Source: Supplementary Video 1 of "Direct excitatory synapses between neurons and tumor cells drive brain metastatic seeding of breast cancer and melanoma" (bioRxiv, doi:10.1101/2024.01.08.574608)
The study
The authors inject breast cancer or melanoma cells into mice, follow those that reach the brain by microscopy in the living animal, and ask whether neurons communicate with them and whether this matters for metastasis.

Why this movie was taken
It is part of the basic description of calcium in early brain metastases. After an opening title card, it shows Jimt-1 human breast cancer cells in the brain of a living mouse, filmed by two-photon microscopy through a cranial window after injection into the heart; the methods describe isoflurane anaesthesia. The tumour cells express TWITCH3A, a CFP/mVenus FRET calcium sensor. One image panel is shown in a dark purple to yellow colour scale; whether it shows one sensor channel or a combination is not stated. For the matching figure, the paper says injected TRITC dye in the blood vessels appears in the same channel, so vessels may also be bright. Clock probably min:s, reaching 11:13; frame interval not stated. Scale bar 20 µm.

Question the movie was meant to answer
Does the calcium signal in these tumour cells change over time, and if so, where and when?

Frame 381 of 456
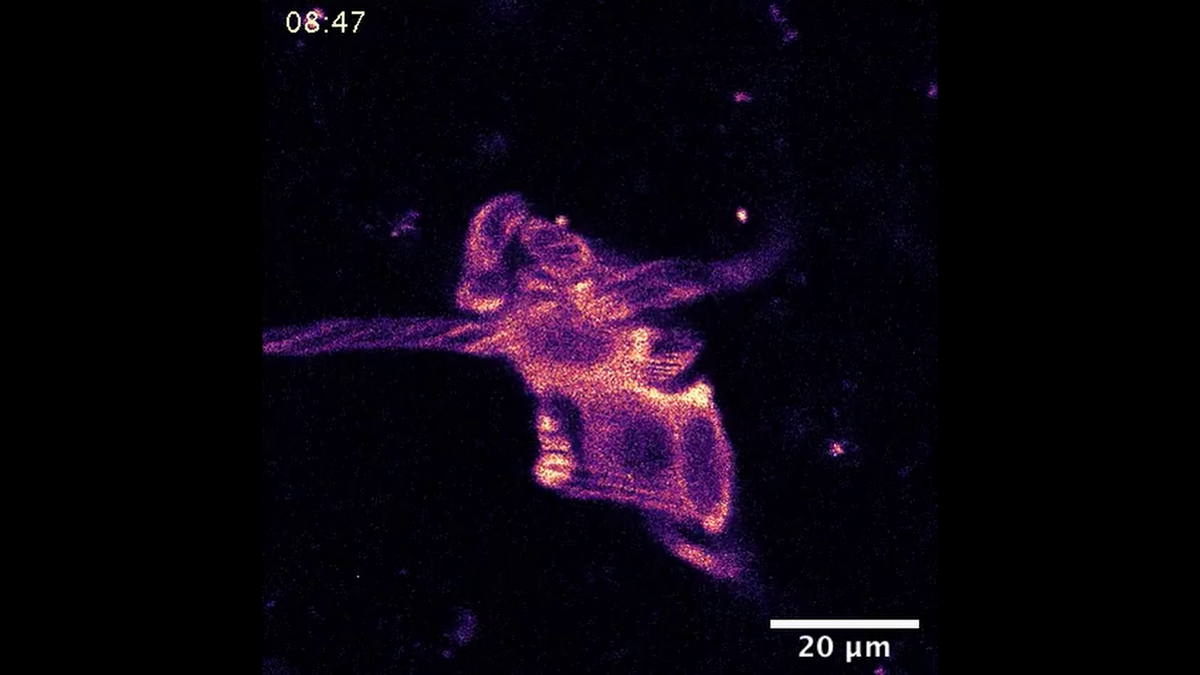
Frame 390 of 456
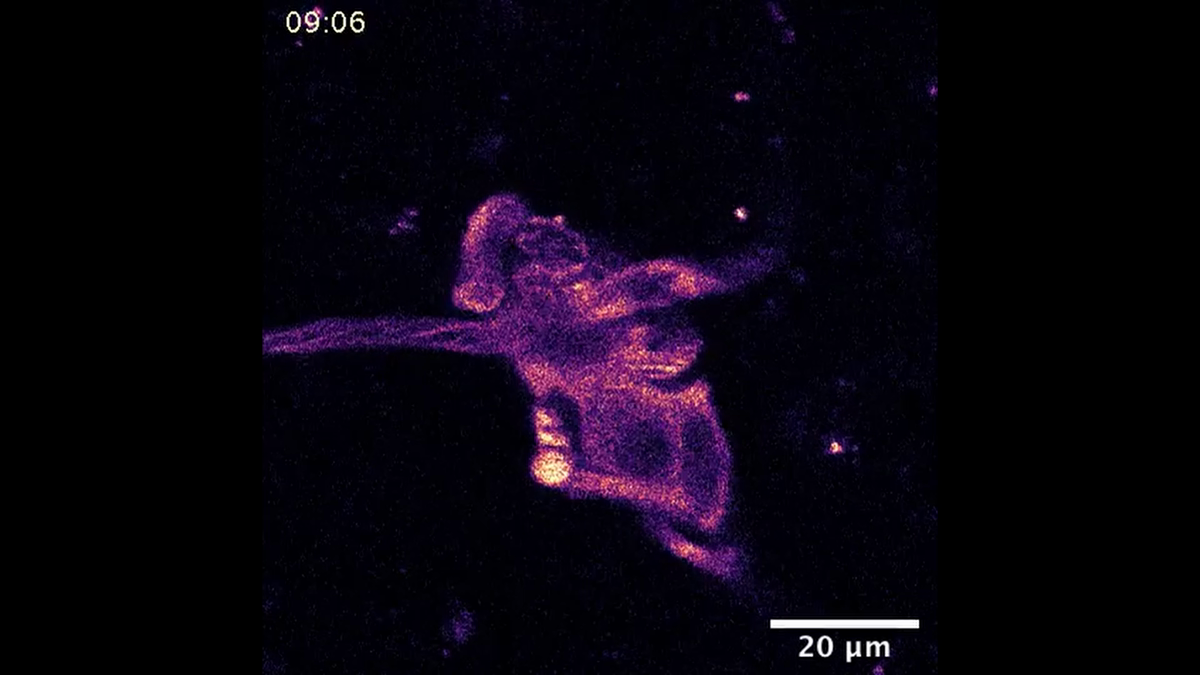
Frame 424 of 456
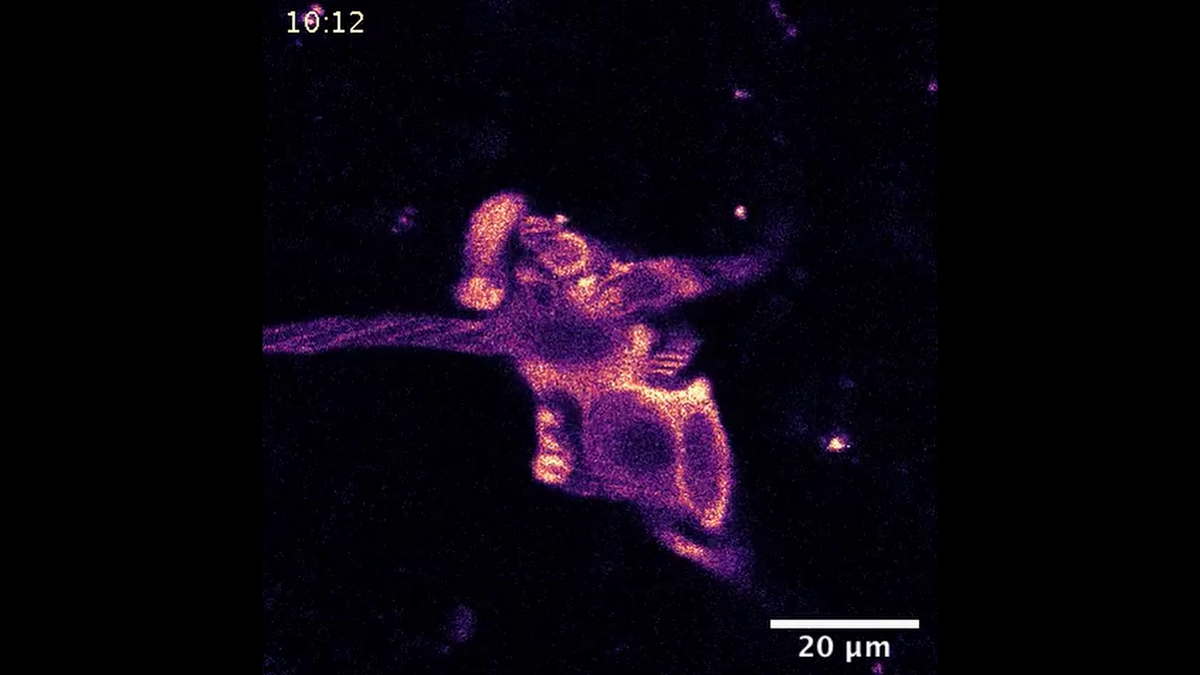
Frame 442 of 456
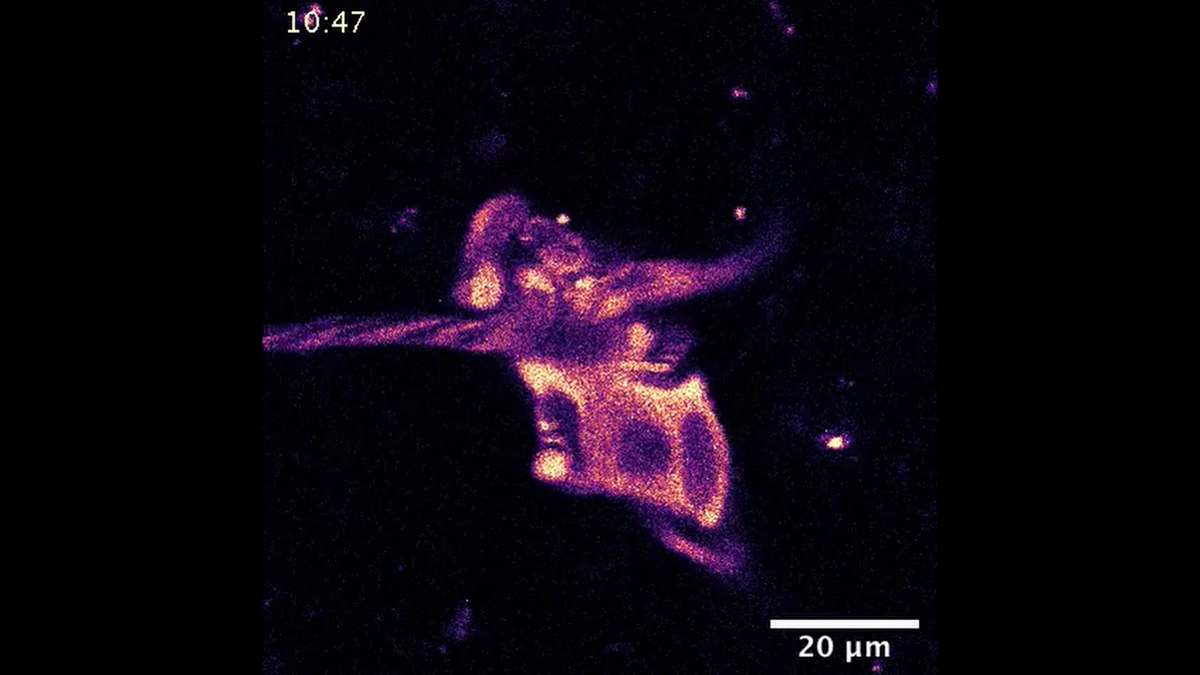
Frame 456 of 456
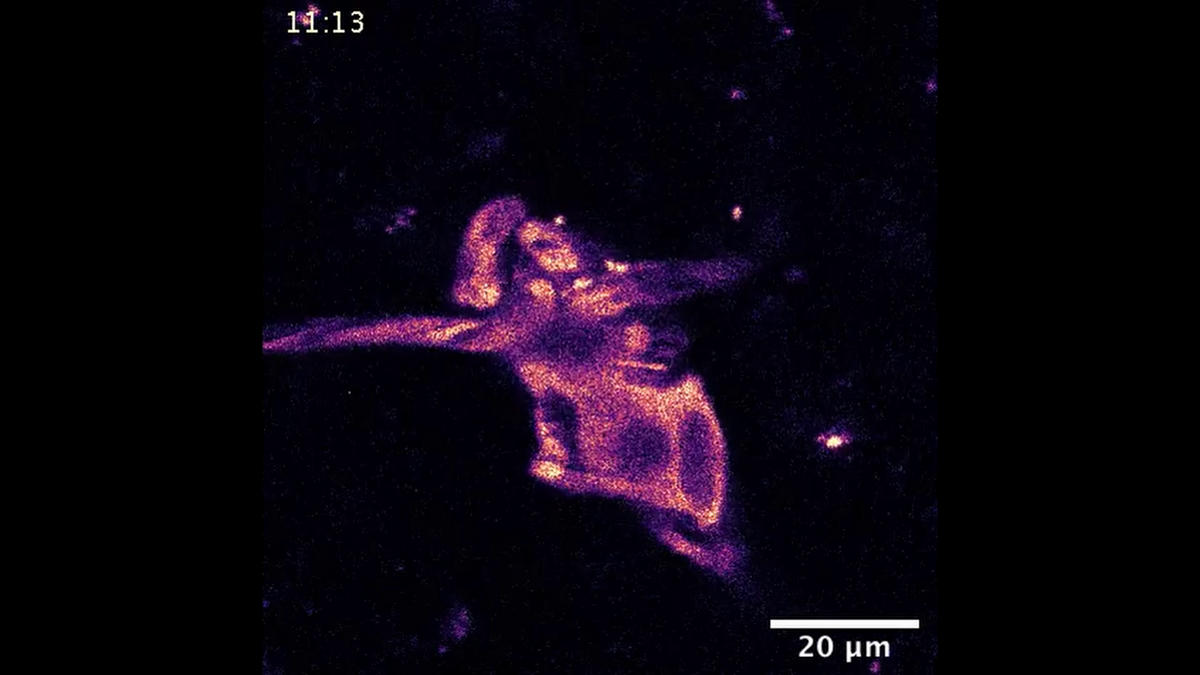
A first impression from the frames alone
The arch acts as an independent calcium unit, perhaps a thin process or hidden fourth cell. At 10:09–10:12 a thin line along the boundary between the upper and round-nucleus cells, its outer corner and the patch beside the flank lobe all brighten, while the upper cell's nuclear region and the round-nucleus cell stay dim. The same line and patch are among the brightest parts in the 08:27–08:47 event. The outer arch followed the upper cell then, but rose with the flank cell at 00:33 and led at 10:09. Inference: it may belong to a cell whose nucleus lies out of plane, or be a process of the upper cell that can hold a local rise. A relay process touching all three cells would explain the changing alliances better than assigning it to one neighbour.

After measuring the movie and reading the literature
Bright arch is a cell already mapped
In one brain metastasis in a living mouse, a thin bright arch between tumour cells keeps its own calcium timing, but the paper already outlines it as a separate cell and plots its signal, apparently with the trace numbers printed in reverse order.

Cell identity and causation cannot be tested here: there is no z-stack, membrane label or stimulation, and everything below comes from one arch in one lesion.

The arch lies between a capillary lobe, a round-nucleus tumour cell and a flank cell. Its brightening at 10:09 is real. Within one frame the corner jumped by about ten standard deviations. The flank followed by 1.8 frames (95% interval 1.5 to 2.3) and the left region by 2.6, while the round cell was falling and the upper nuclear region almost flat. It is the only one of the arch's three large rises that it clearly led. At 00:33 it tied with the flank, and at 08:27 it trailed the patch and upper region by 0.7 frames.

Is it separate? In 4 of 4 events confined to the flank or round cell, the corner reached no more than 20% of its 08:27 size. Neighbour signals fitted to earlier frames predict a rise of 10 at 10:09, where 67 was seen, although they explain 58-67% of its variance overall. So it is not simply flank or round-cell cytoplasm.

Which cell it belongs to is less sure. Arch and patch share 3 of 3 large rises and two small dips. Against one cell, they fell seven frames apart at 00:33 and share no quiet-period fluctuation, a weak test. A process of the upper cell remains possible at about 25%, since separation from it rests mainly on 10:09. A relay is poorly supported: in 3 of 3 flank events the left region rose with little arch response.

The source paper already treats the arch as a cell. Fig. 1e outlines it as cell 2 and the patch as cell 1, and plots both. Supplementary Fig. 2 does not show this recording. What the passages read leave out is the onset order.

The check also exposed an apparent labelling slip, which is an inference. Trace 1 carries the events of the flank cell, number 5 on the map; trace 2 carries the 09:45 event of the round cell, number 4. Full reversal fits best among 120 orders; the printed order ranks 105th. The digitising was by eye and not blind, and swapping traces 4 and 5 fits nearly as well. As printed, the arch would be given the round cell's behaviour. I did not test whether the paper's pooled counts are affected.

The nearest other paper opened describes propagation order between glioblastoma cells in culture. Video 2 shows an ordinary parallel: two touching cells share three large events and one has extra activity.

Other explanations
1. Thin process of the upper cell with a local rise (about 25%). For: patch, patch base and upper nuclear region start together at 08:27, and patch and upper nuclear region fall together at 00:33. Against: upper nuclear region rises only 8% of its 08:27 size at 10:09, and lacks the rebound at 161-163. A dim nucleus may hide a small cytosolic rise.

2. Overlap of flank, upper or round cytoplasm as the whole signal (about 7%). For: neighbours explain 58-67% of variance; small arch rises in flank events grow when the region is shifted towards the flank cell. Against: 4 of 4 flank or round events lack a comparable arch rise, and 10:09 is not predicted.

3. Vessel dye (about 1-3%). The adjoining lobe falls while the arch rises, and vessel regions flicker without the plateau. No dye-only channel exists to settle it.

4. Relay linking three cells (about 5%, not exclusive of the above). In 3 of 3 flank events the left region rises (0.34-0.40 of its 08:27 size) with little arch response. At 10:09 the round cell stays down for about 12 frames. The needed test, uncaging or ablation, cannot be run here.

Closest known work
Nearest: the source preprint 10.1101/2024.01.08.574608 (opened). Same arch, outlined as a cell and plotted. Left over: onset order in 3 events, and the apparent reversal of trace numbers.

PMC11457690 (opened by keyword): glioblastoma networks in culture, with synchronised Ca2+ transients and propagation direction between coactive cells. Same kind of cell-to-cell order; differs in tumour, culture and scale.

PMC5828067 (opened by keyword): gap junctions pass calcein in MCF7 clusters. Shows breast cancer cells can couple; no calcium match in the passages returned.

PMC13114959 (opened by keyword, review): gap junctions, Ca2+ and microtubes in breast cancer brain metastasis; no cell-by-cell timing in passages read.

PMC12513486 (opened by keyword): synaptic transmission in breast cancer brain metastasis; no calcium match.

PMC5640625 (abstract only): astrocyte calcium waves by gap junction and ATP.

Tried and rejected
Neighbour mixing as the sole source (fails at 10:09, though it explains over half the variance overall). Vessel dye. Repeated frames and drift. Scan delay: the arch-patch order reverses. Obligatory relay. Printed trace order. Quiet-period shared fluctuation as proof that arch and patch are one cell: r = 0.03, and patch with patch base only 0.17, so the test had little power and gave no support. Video 2: some sub-regions touch vessel light, so only large peaks were used.

